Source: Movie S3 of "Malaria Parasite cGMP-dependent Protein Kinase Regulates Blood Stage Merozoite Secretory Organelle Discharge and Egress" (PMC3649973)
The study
The authors use drugs and an inhibitor-resistant mutant to ask what the cGMP-dependent protein kinase of the malaria parasite Plasmodium falciparum does in blood-stage egress, the exit of merozoites (the invasive daughter parasites) from infected red blood cells. Schizonts are the late, multinucleated stage inside the red cell.

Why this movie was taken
It is the untreated control for a companion movie of an identical culture given zaprinast, a phosphodiesterase inhibitor. Purified mature schizonts of wild-type clone 3D7, about 25% of them segmented (divided into individual merozoites), are filmed without zaprinast in a sealed chamber at 37°C. Single greyscale panel, differential interference contrast, 100× oil objective; no fluorescent marker. Images were taken every 5 s for about 30 min; the printed clock (h:min:s) runs from 00:00:00 to 00:29:14. Scale bar 10 µm.

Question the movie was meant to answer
What happens to mature schizonts over about 30 min without the drug, and how many, if any, change?

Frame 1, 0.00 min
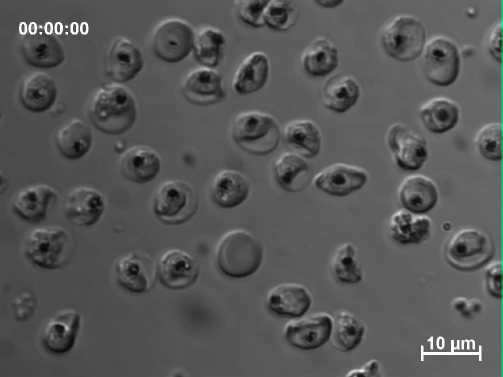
Each of these red cells houses a *Plasmodium falciparum* parasite inside a parasitophorous vacuole, so a daughter merozoite must cross two membranes, the vacuole's and the host cell's, to get out. Nearly every cell carries a compact dark clump of haemozoin, the crystallised waste of haemoglobin digestion, which marks it as infected; the one smooth, pigment-free disc is probably an uninfected cell.

From other work, rising cGMP activates the parasite's protein kinase G, which promotes calcium release and discharge of the protease SUB1. SUB1 then processes vacuolar proteins, and the vacuole and red cell membranes break in turn. Phosphodiesterases restrain this by degrading cGMP. Without zaprinast they remain uninhibited, so this culture shows how often schizonts leave on their own schedule.

The population is mixed in maturity. Many parasites are smooth or only faintly textured around their pigment, often with a rim of host cell still visible, which suggests that they are not fully segmented, although DIC cannot settle this for each cell. One schizont in the close-up is a lobed, grape-like mass of merozoite-sized units still held together, making it a candidate for egress, or already an exited cluster that failed to disperse. A few small free bodies may be merozoites or debris from earlier rupture. Most host cells look intact, and a single frame cannot show whether any has begun to egress.

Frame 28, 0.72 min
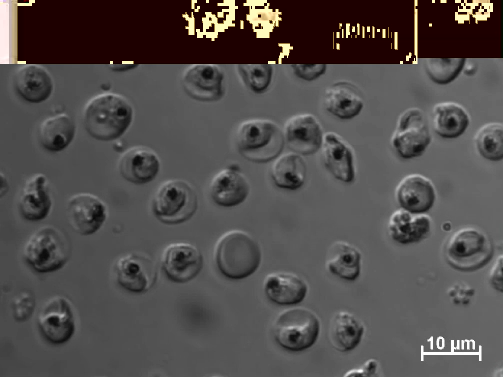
No schizont visibly ruptures in these first 40 seconds or so; the infected cells mostly rock and turn as they settle. The spindle-shaped infected cell pivots toward its neighbours but keeps its pointed ends and pigment, so passive tumbling explains its movement better than swelling or contraction. Another infected cell near the scale bar turns from an edge-on oval to a rounder view that exposes pale host cytoplasm beside its parasite. A visible host rim therefore depends partly on orientation and is a weaker sign of immaturity than I implied earlier.

The lobed schizont stays clumped. From other work, merozoites normally scatter within seconds of rupture, so it is probably either still waiting or an exited cluster that failed to disperse. The small free bodies now look like a rosette of about six merozoite-sized units, most likely the same cluster turned or refocused, not newly released parasites.

Corruption hides the top of this frame, so cells there cannot be scored.

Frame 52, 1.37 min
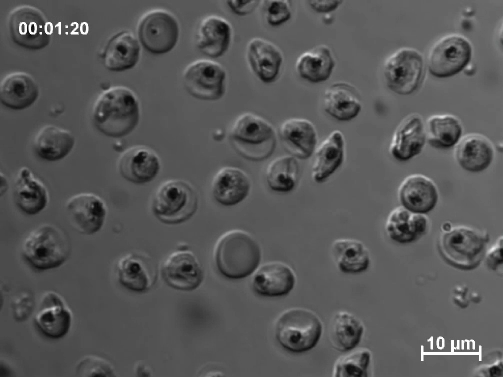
The infected cells still show no egress by 1:20. The most abrupt change is in the two-lobed infected cell beside the tumbling cell to its right: it keeps its shape until 1:15, then appears as a narrow, ridged body 5 s later. Rupture would be expected to scatter merozoites and leave the pigment behind, but this cell keeps its dark haemozoin and no merozoites appear around it, so it has most likely flipped edge-on. The spindle-shaped cell likewise swings through an upright position with its pointed ends intact.

The lobed schizont remains a tight clump, so it has gone well past the time in which a normal burst disperses. The small free rosette opens into two or three loosely linked groups and stays within a few micrometres, as weakly attached merozoites or debris drifting in fluid might.

The cells hidden earlier by the corrupted strip are visible again and appear intact, including a second smooth disc with only a tiny dark spot, perhaps uninfected or carrying a young parasite.

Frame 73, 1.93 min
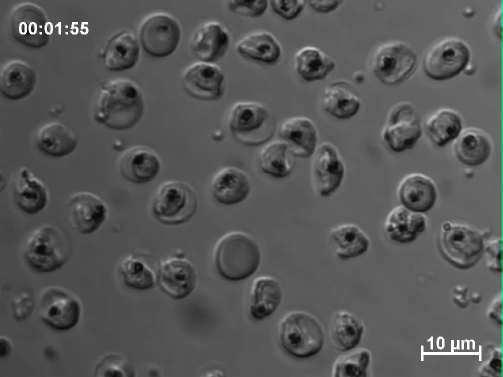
The schizonts remain intact to 1:55. The two-lobed infected cell gives the clearest evidence: by 1:30 it has regained its pale arched lobe above a pigmented parasite and then holds that form. This supports the earlier edge-on reading, because a burst cell would not reassemble. The spindle-shaped cell rolls to show a broader face, so its narrow outline was partly a matter of viewing angle.

A small round body sits beside the large infected cell to the upper right at about 1:45 to 1:50, then lies free by 1:55. It was probably not released there: a blurred body was already drifting nearby at 1:20, and the host cell keeps its pigment and outline. It could be a stray merozoite or debris.

The images are 5 s apart here except for one 10 s step after 1:20. A burst could fall inside such a step, but its scattered merozoites and bare pigment would still be there afterwards, and none appear. The lobed schizont stays clumped, either because its dispersal failed or because it is still enclosed and maturing slowly.

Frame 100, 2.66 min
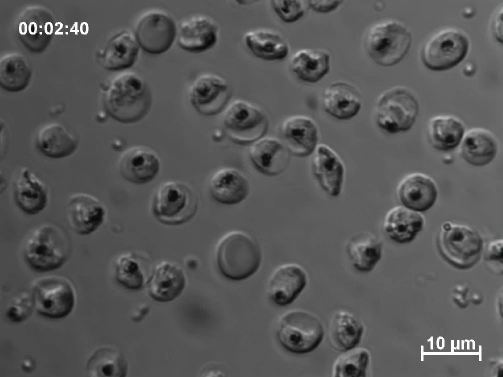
Egress still has not visibly begun by 2:40: the pigmented cells of 1:55 that can be followed are still whole, and no fresh burst of merozoites appears. The two-lobed infected cell broadens within about 10 s into a nearly round disc, its pale host cytoplasm now spread around the parasite and its haemozoin at one edge. Swelling can precede rupture in other work, but this cell has already flipped edge-on and back, so turning face-on is the likelier cause.

The lobed schizont closes its apparent cleft as its smooth, dark lobe draws in behind the granular part. The lobe may belong to the same cell or be a separate pigmented body pressed against it; either way the granular part keeps its outline, so a still-enclosed, segmented schizont fits at least as well as failed dispersal.

The small body below the neighbouring pair briefly looks like a bud at 2:20, yet it was already free at 1:55 and separates again, so it is probably a drifting merozoite or debris. A doublet emerges at 2:20 beside an infected cell at the lower edge and drifts up toward the paired cells by 2:40. That cell and both neighbours keep their pigment, so the doublet is probably older free material.

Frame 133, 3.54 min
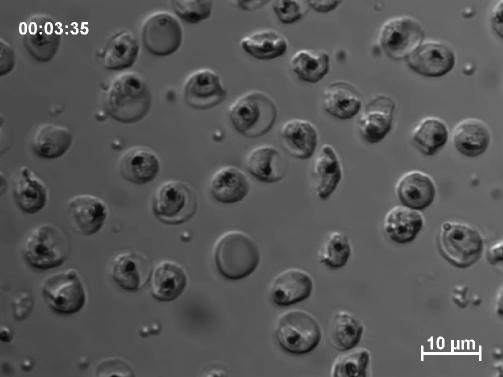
No whole schizont bursts by 3:35, so the parasites stay in their holding phase. At the lower-left edge lie signs of an older exit. A pale cluster of about six merozoite-sized units has rested there since the start, and a small pigmented body, probably a residual body or dead parasite, drifts in from the edge of the field, crosses the cluster between 2:40 and 3:15 and moves off again. The cluster keeps its shape throughout, so this passage is not fresh egress.

The larger infected cell beside the cluster shows a knob on its rim, either an attached particle or a fold exposed by tilting.

The two-lobed infected cell narrows again, with a pale host-cell cap above its pigmented parasite. That return argues against its earlier broadening as pre-rupture swelling. The lobed schizont stays compact, and the stray body below the neighbouring pair drifts out of focus, supporting its reading as free material.

Small bodies also appear at the lower-right edge; their source is out of view.

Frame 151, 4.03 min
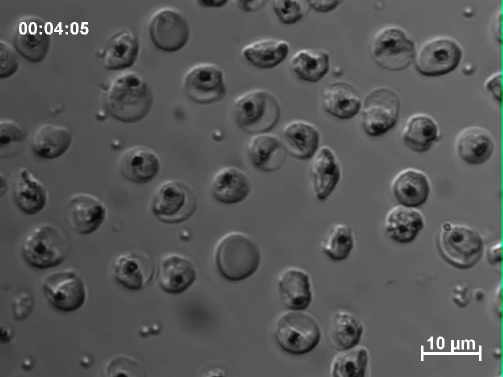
The schizonts still hold their merozoites inside at 4:05: each whole infected cell that can be followed keeps its pigment and outline, and no new scatter of daughters appears. Probably few, if any, had reached the committed final step when filming began.

The two-lobed infected cell broadens its pale host-cell cap again over about 20 s, then holds it. This second reversal makes reorientation more convincing than swelling. The oval infected cell above the round one near the lower edge turns upright between 3:40 and 3:50, pigment intact.

A small body drifts between the separating neighbours at right, pausing by one and ending against the other. It could be a merozoite, but brief contact with cells already infected is no evidence of invasion.

At lower left, the pale cluster stays together, favouring an old remnant over fresh egress, and the neighbour's knob flattens into its rim, as a tilting fold would. The lobed schizont remains compact.

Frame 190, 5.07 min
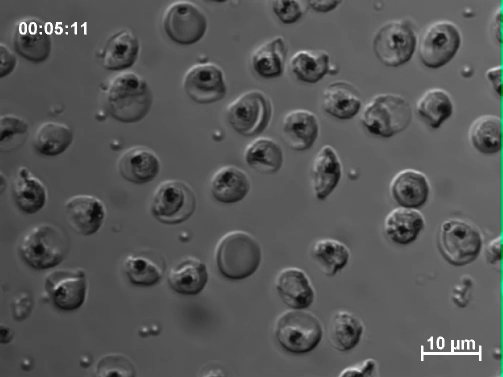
The schizonts are still holding their merozoites at 5:11, with no new scatter of daughters or bare haemozoin, so the final membrane-breaking step remains unseen in any whole cell. The two-lobed infected cell looks most altered: its parasite side becomes angular and puckered from about 4:30, then its pale host-cell lobe swings from above the parasite to beside it by 5:11. The haemozoin moves to the opposite side from the lobe, as expected if the cell turns as a unit. Rotation probably explains most of the change, though a slow change in host-cell shape cannot be excluded.

Nearer the centre, a small infected cell narrows around 4:30 to 4:40 and is round again by 5:11, so its thin profile was a passing edge-on view.

The stray body touching the two-lobed cell's right-hand neighbour slips beneath it and drifts to the spindle-shaped cell, which confirms that the contact was not invasion. The lobed schizont stays compact.

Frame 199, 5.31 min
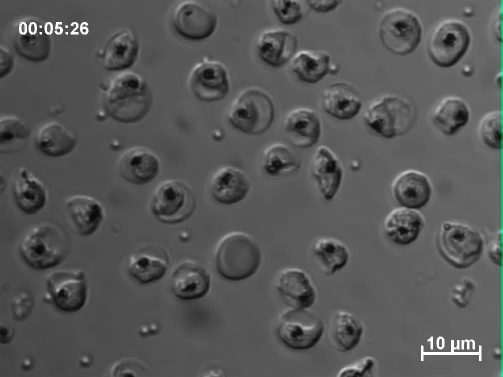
The schizonts remain in the holding phase to 5:26: no whole infected cell releases merozoites or leaves bare haemozoin behind. The two-lobed infected cell now keeps its pale host-cell lobe beside the parasite, with pigment at the opposite edge. It neither swells nor collapses, so nothing suggests that its puckering led into rupture.

The strongest change in cell outline is in the infected cell just left of centre with the crescent of host cytoplasm. Its crescent opens within 5 s into a broad pale compartment and then stays that way. An early loss of host-cell shape is conceivable, but a turn is likelier, because the parasite and outer rim persist. The small infected cell below it drifts about 3 µm toward the spindle-shaped cell while its pigment moves to one edge, also consistent with rolling.

The stray body stays near the spindle-shaped cell without attaching. The lobed schizont remains compact, so mature-looking parasites are still not leaving on this timescale.

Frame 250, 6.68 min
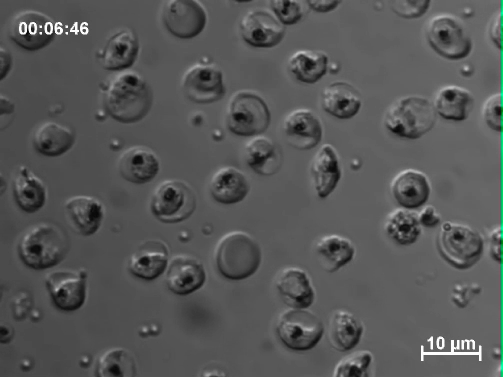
The coarsely granular schizont touching the round infected cell at right is still enclosed at 6:46, but a pigmented body has come away from its side. Until 6:26 this body shows only as a smooth, dark corner on the schizont, where its dark lobe lay at the start of filming. By 6:31 a separate compact body about 3 µm across, carrying its own dark pigment, sits in the notch between the schizont and the round cell. Nothing is seen approaching beforehand, so it most likely slid out from behind the schizont, perhaps a residual body or a small dying parasite that had been lying against it.

Freed of this cover, the schizont shows merozoite-sized units packed around central haemozoin in a sphere about 6 µm across. Its margin looks knobbly but closed and no unit leaves it, so neither membrane need have opened. It is clearly segmented and is the best candidate for egress.

Elsewhere the small central infected cell thins to a teardrop, then regains its pale host lobe, so it rolled. Other trackable infected cells stay whole.

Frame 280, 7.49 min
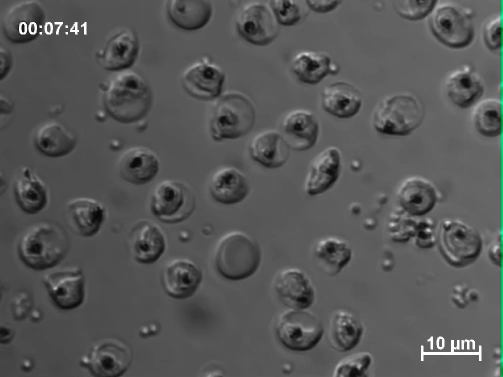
The coarsely granular schizont beneath the round infected cell has now burst, the first clear egress in this movie. It holds its merozoites in a knobbly ball through 7:16. At 7:26 it is still closed but visibly smaller, about 5 instead of 6 µm across. By 7:31 the ball has broken open into an irregular spray, and by 7:41 single merozoites lie up to about 8 µm away, while many remain clumped near the site. The last barrier therefore failed within 5 s.

The shrinkage just before release could be the host cell drawing in around its merozoites; in other work the vacuole rounds and the red cell shrinks and becomes leaky in the minutes before egress [PMC3564835]. It rests on a single image here, and a turn of the schizont could contribute. DIC cannot show when the vacuole membrane opened.

The pigmented body beside the schizont is caught up in the spray. The round neighbour shifts and acquires a small body on its rim, perhaps a merozoite, with no entry visible. Other trackable schizonts stay whole, so egress is abrupt but not synchronous.

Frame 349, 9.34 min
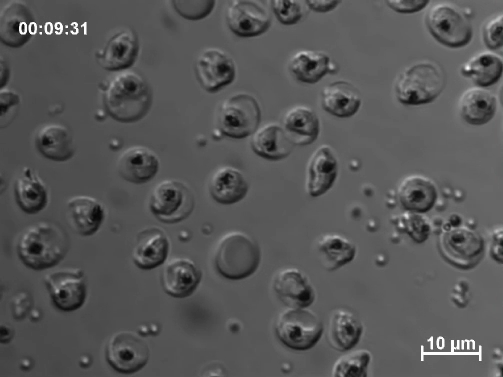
The burst schizont's merozoites are now spreading slowly, after an abrupt release. At 7:41 most are still clumped, but the clump shrinks by stages, and by 9:31 a dozen or so single merozoites lie around the round infected cell and its right-hand neighbour. They creep only a few micrometres over two minutes, as particles diffusing in still fluid would. The force that threw the first ones out was therefore spent at rupture, and adhesion probably held back the rest.

Two pigmented bodies are visible in the clump after the burst. One leaves at about 8:16 and settles above the right-hand neighbour by 8:36; it is probably the schizont's own residual body carrying haemozoin. The other, probably the pigmented body that lay beside the schizont before rupture, stays in the crumpled, dark-spotted mass, which may also hold host-membrane remnants and undispersed merozoites.

Several merozoites touch infected cells, but none visibly enters. The two-lobed cell narrows and then broadens again, consistent with turning, and no second egress is visible.

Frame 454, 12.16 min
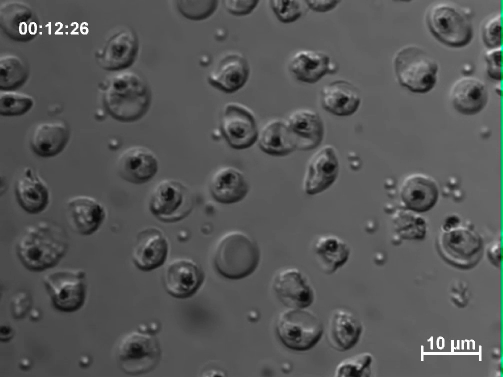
The next schizont may now be nearing egress: in the large granular infected cell near the left edge, the part that looked smooth through 11:56 is filled with merozoite-sized units by 12:26, and its outline is scalloped. Merozoites probably separated and spread through the red cell after the vacuole membrane gave way, a step known from other work to precede host-membrane rupture. Rolling or a slight focus shift could also expose more units, and none has left the cell.

At the earlier burst, most free merozoites have settled, probably sticking to the glass or nearby cells. The rest drift, one stopping beside a body near the spindle-shaped cell. Nearly five minutes after release, the round infected cell shows no entry; merozoites are known to lose invasiveness within minutes. The dark body stays attached to its right-hand neighbour, and the leftover mass becomes more ragged.

The pale-lobed cell at upper right swings its pigment across its base, consistent with rolling. No second rupture is visible.

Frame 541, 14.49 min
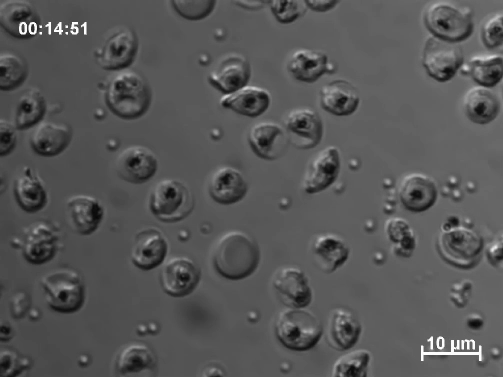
The large granular schizont near the left edge is shrinking around its merozoites without releasing them. At 13:34 its units still fill a broad, scalloped mass about 9 µm across. From about 13:56 the mass draws in steadily, and by 14:51 it is a knobbly ball about 6 µm across with haemozoin inside. The change takes about a minute and shows no burst, so it is not egress. The host red cell probably collapsed onto the merozoites after the vacuole opened; in other work host-cell shrinkage and leakiness are steps before release [PMC3564835]. A turn of the cell could add to the effect. One or two merozoite-sized bodies that project from its side as it shrinks stay next to it, perhaps in folds of membrane or stuck to the surface.

At the first burst site, the ragged remnant lasts to 13:56, then becomes compact, pigmented, paired bodies by 14:26, as if it had folded or turned. A merozoite appears to skirt the round infected cell's rim and join the group beyond without entering.

A free dark body near the scale bar drifted in from below, so it marks no rupture there. Other changing cells, including one turning edge-on at upper centre, keep their pigment and fit rolling.

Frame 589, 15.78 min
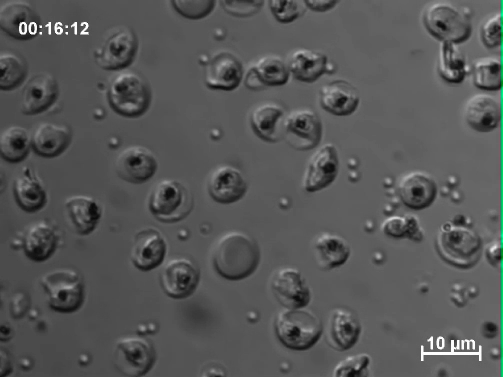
No further whole schizont bursts by 16:12, so the population remains mostly in its holding phase. The pale-lobed infected cell at upper right narrows from a broad disc to a ridged profile between 15:01 and 15:16, swings diagonal at 15:42 and stands upright again. It keeps its pigment and sheds no merozoites, so its thin, partly emptied host cell has probably turned edge-on. It has not yet shown its broad face again, so folding or collapse of the host cell remains possible.

The large granular schizont near the left edge stays a compact ball, about 6 µm across, around its pigment and gains no new scatter. It holds the smaller size for over a minute, which fits lasting shrinkage of the host cell around its merozoites better than a brief turn. The small body beside it stays attached or trapped at its surface.

A second drifting body settles beside the merozoite near the spindle-shaped cell by 15:57. Merozoites around the round infected cell mostly stay put, with no entry visible, and the nearby burst remnant rotates. The old rosette above the scale bar loosens further.

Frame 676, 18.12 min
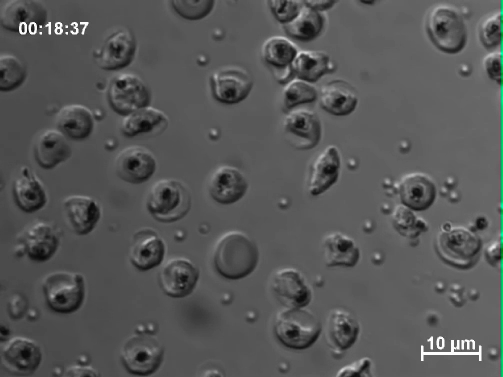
No further whole schizont visibly ruptures by 18:37; the main disturbance is physical, not parasite-driven. Between 18:27 and 18:32, in a single 5 s step, several loosely attached infected cells shift by roughly 4 to 5 µm in broadly the same direction while others stay put, most likely because fluid moved through the chamber. The pale-lobed cell and the round cell below it disappear from their places then, but they leave no merozoite spray or bare haemozoin, so they were probably carried toward or past the edge. They can no longer be scored.

Before leaving, the pale-lobed cell shows its broad host compartment again from 16:57, which argues against the folding or collapse I considered earlier.

The first burst's remnant opens into a granular, pigmented mass at 16:57, narrows and broadens again, as a flattish tangle of membrane and trapped merozoites might when turning. Eleven minutes after release, merozoites still sit against the round infected cell without visible entry. One near the spindle-shaped cell drifts away. The granular schizont near the left edge stays knobbly and compact, with no merozoites released.

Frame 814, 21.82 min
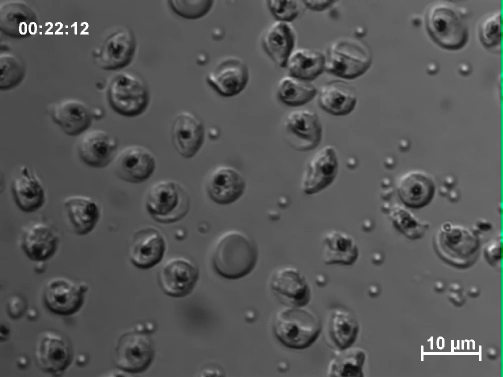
The schizonts go back to holding after the fluid disturbance: none bursts by 22:12, and the first burst remains the only clear egress. The infected cells in the upper central cluster mainly exchange contacts and roll. One comes down from the top edge by 18:42 and rests against the cluster's right-hand side by 19:57, its fold and pigment intact. Another opens a pale host compartment at 20:27 to 21:07, then turns into a narrow teardrop by 21:40 without shedding merozoites. The crescent-bearing cell gains, loses and regains a pointed edge, so it is probably rocking.

The granular schizont near the left edge looks rounder and less ragged at its reduced size, consistent with merozoites still held inside a shrunken host cell. The round granular cell above has coarse, merozoite-like units inside a continuous rim, making it a candidate for later release.

The first burst's remnant elongates, spreads and flattens as a loose tangle would. Extra single bodies, including one that drifts up beside a merozoite by 22:12, are probably earlier products still moving. Fourteen minutes after release, no entry into the round infected cell is visible.

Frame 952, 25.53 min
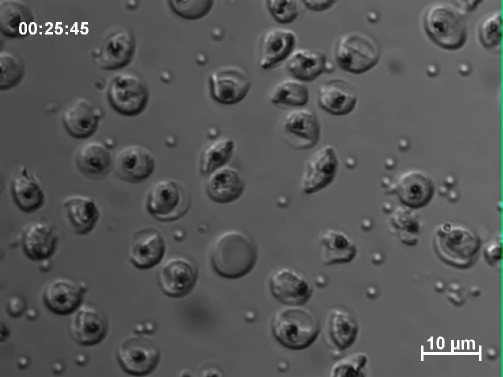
The schizonts remain in their holding phase to 25:45, with no new burst and only one clear egress so far. In the upper central cluster, one infected cell draws into a racket shape by 22:48 and keeps a thin point until 24:32, then looks rounded at 25:08 and blunt-ended at 25:45. It keeps its pigment and sheds no merozoites, so its flattened host-cell margin was probably seen edge-on. The oval cell to its lower left reaches another round infected cell by about 23:15 and later turns spindle-shaped, also intact.

The round granular cell I proposed as a candidate for release keeps coarse units inside a continuous rim; their sharpness varies with focus or turning, but none leaves. The compact granular schizont near the left edge also holds its merozoites, about 11 min after it shrank.

A single body at lower left appears where an infected cell has drifted away whole, so it was probably hidden beneath. The first burst's remnant contracts into a ragged clump, and the dark, probably haemozoin-bearing body leaves its neighbour by 24:00. Merozoites still rest beside the round infected cell, 18 minutes on, without visible entry.

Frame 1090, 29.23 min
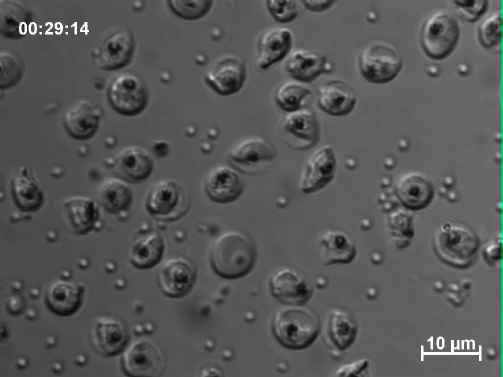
The large granular schizont near the left edge has now burst, the second clear egress. It is a knobbly, pigmented ball at 26:00, draws out into a pear shape at 26:03, and by 26:07 is replaced by a spray of merozoites reaching roughly 10 µm. The last barrier therefore opened within about 4 s, some 11 min after the cell shrank. The brief pear shape may be the host membrane straining or starting to give way, though it rests on one image.

Dispersal is more complete than in the first burst, with no large clump left. The merozoites are blurred at first, then sharpen as single bodies by 29:14, as if thrown up and then settling. A dark body, probably the haemozoin-bearing residual body, drifts more than 20 µm away.

A merozoite-sized body reaches the rim of the smooth, probably uninfected disc at 29:04 and moves about 5 µm across its face by 29:14. It may be drifting over the cell or lightly attached; the film ends too soon to show entry.

Other infected cells roll but stay whole. About two clear egresses among several dozen cells in 29 min suggest that untreated schizonts leave individually, with most still waiting.

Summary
A *P. falciparum* schizont holds its merozoites behind the vacuole membrane and the host red cell membrane. In other work, cGMP-activated protein kinase G triggers calcium release and SUB1 discharge; the vacuole rounds up and ruptures, then the red cell membrane becomes leaky and opens [PMC11731718]. This movie shows only the outward shape changes: long waiting, shrinkage around the merozoites, then abrupt rupture.

From 0:00 to 7:26 no whole cell bursts. The lobed cell beneath the round infected cell is a granular schizont with a smooth, dark lobe. A pigmented body, probably this lobe, comes away at 6:31. The schizont is smaller at 7:26 and open at 7:31. Its merozoites then creep apart slowly, leaving a ragged remnant.

The large granular schizont near the left edge fills with merozoite-like units by 12:26, shrinks between about 13:56 and 14:51, holds that size for 11 min, and bursts between 26:03 and 26:07, dispersing more completely. A disturbance at 18:27 to 18:32, probably fluid flow, moves loose cells without opening any. The other infected cells that can be followed turn or drift but keep their pigment.

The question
Without zaprinast, most mature schizonts stay intact for 29 min, and two clearly burst, at different times. The movie answers this largely but not completely. The first burst is shown by 7:26 against 7:31, the second by 26:03 against 26:07.

Roughly 40 infected cells are in view, so about one in twenty left. If the stated 25% segmented holds here, that is about one in five of those ready, but DIC cannot identify them reliably. Images are 5 to 10 s apart, too close to hide a burst and its products, but cells leaving the field and merozoites of unseen origin make two a minimum. The companion zaprinast film of a similar field shows at least five bursts between 18:20 and 24:12 alone. One field of each cannot give a rate.

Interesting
1. Both schizonts became smaller before bursting: the first from about 6 to 5 µm across in the last 10 s, the second from about 9 to 6 µm over a minute, 11 min ahead. In other work the shape changes before egress last under 10 min, about 7 on average [PMC3564835], so the second was slow. Confidence is moderate for the second, which kept its new size, and low for the first, which rests on one image. Labelled vacuole and red cell membranes, filmed in three dimensions, would show which membrane opens or shrinks when.

2. The first burst left many merozoites clumped with a ragged remnant, whereas the second scattered nearly all. Membrane breakdown, adhesion or stored mechanical force may differ, and the first had a pigmented body and a neighbour pressed against it. The difference is clear, its cause unknown, and two events are few. High-speed imaging of many bursts with a membrane label would help.

3. Merozoites lay beside the round infected cell for over 20 min without visible entry. They may have lost invasiveness, or infected cells may be poor hosts. I am confident that no entry was seen, but not why. Adding fresh red cells at set times after egress would separate these explanations.

